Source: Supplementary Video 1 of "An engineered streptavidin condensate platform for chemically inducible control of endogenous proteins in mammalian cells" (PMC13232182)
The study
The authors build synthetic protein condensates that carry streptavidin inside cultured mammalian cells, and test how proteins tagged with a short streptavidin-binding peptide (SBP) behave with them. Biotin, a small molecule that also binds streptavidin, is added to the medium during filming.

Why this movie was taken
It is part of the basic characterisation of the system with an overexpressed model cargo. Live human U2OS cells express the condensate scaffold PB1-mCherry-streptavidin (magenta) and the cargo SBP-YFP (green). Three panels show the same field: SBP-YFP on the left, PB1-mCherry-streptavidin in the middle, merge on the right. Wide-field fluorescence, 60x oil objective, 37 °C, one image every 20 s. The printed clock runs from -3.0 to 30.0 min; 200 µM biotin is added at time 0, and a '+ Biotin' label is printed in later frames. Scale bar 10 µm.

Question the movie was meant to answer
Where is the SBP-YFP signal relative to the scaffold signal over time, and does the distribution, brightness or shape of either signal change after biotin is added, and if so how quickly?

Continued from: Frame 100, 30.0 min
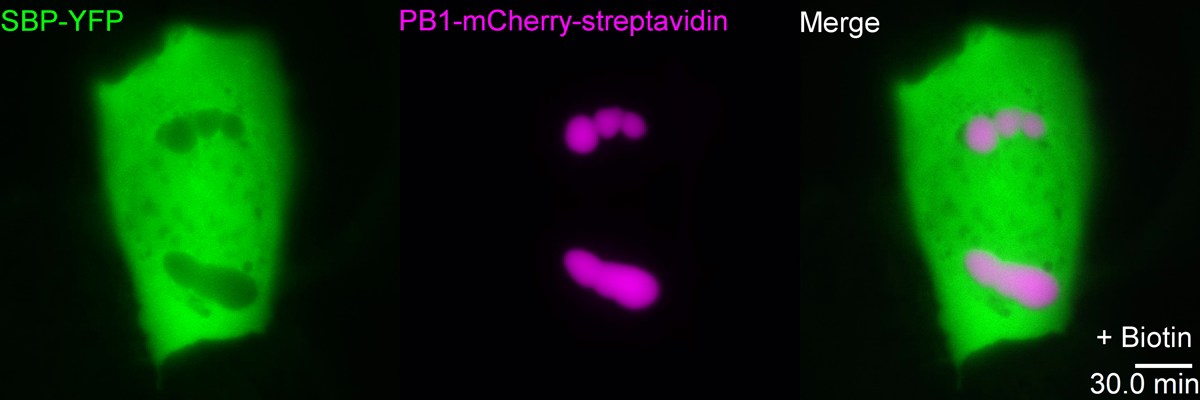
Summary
PB1-mCherry-streptavidin forms condensates whose streptavidin pockets store SBP-YFP. Biotin binds the overlapping site far more tightly, so it should occupy the pockets and stop cargo from rebinding. At -3.0 min, nearly all visible SBP-YFP sits in two clusters of condensates within one cell, probably binucleate. The first clear loss comes about 1.7 min after biotin, and the cytoplasm brightens from 2 min. Cargo then leaves from one side inward: the smaller cluster empties by 3.3 min, and the larger by 5.0 min in an accelerating sweep. Freed SBP-YFP brightens the nearby cytoplasm first and mixes across the cell within about a minute. Both nuclei fill more slowly, with half-times of about 1.1 to 1.4 min, and level off by 9 to 10 min, as expected for slow pore passage. The scaffold stays condensed throughout, with no visible recapture by 30 min. Meanwhile the cell narrows, its edge retracts and briefly extends, and the two clusters drift about 2.5 µm apart, with no shown link to biotin.

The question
The movie answers clearly for this cell. SBP-YFP overlaps the scaffold before biotin (-3.0 min) and is almost all still there at 1.3 min. It is partly released at 3.0 min, and all visible cargo is out by 5.0 min, when the condensates are darker in YFP than the cytoplasm; they remain so at 18.0 and 30.0 min. The scaffold keeps nearly the same shape and dims by only about 5% over 33 min, with no step at release. Two parts stay open: YFP saturation hides early losses, and wide-field light hides any small retained fraction. One cell without a vehicle control cannot show variability or prove that biotin is the cause. The timing strongly suggests it, and in the paper's Supplementary Video 7 cargo likewise leaves condensates only after biotin, with two neighbouring cells emptying more than a minute apart.

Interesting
1. Cargo empties as a directional front, and faster than SBP should leave by itself. Purified SBP leaves streptavidin with a half-life of about 14 to 23 minutes (calculated from PMC3712923), yet whole lobes here empty within a minute or two. Biotin therefore probably speeds displacement, perhaps by taking SBP's two pockets one at a time, and is captured by the outer sites first. Both clusters begin on the same flank, in one the smallest lobe and in the other the largest, so lobe size alone does not set the order. I am fairly sure of the front and speed, but unsure of their causes. Unsaturated confocal imaging across condensate sizes and biotin doses, with a faster-entering biotin ester (PMC12708715), would test this: an uptake-limited front should speed up.

2. Emptied condensates look darker in YFP than the cytoplasm. The network may partly exclude unbound protein, or condensate volume may simply displace cytoplasm. I am confident of the darkness, less so of the reason. Confocal partition measurements of YFP without SBP, and of inert probes of several sizes, would separate these.

3. Touching lobes stay distinct for 33 min, loaded or empty, although the larger cluster shortens slightly. The scaffold may be partly gelled or very viscous, with its cohesion independent of cargo. I am moderately sure. Photobleaching half of a lobe before and after biotin, and following fusion of newly touching condensates, would test this.

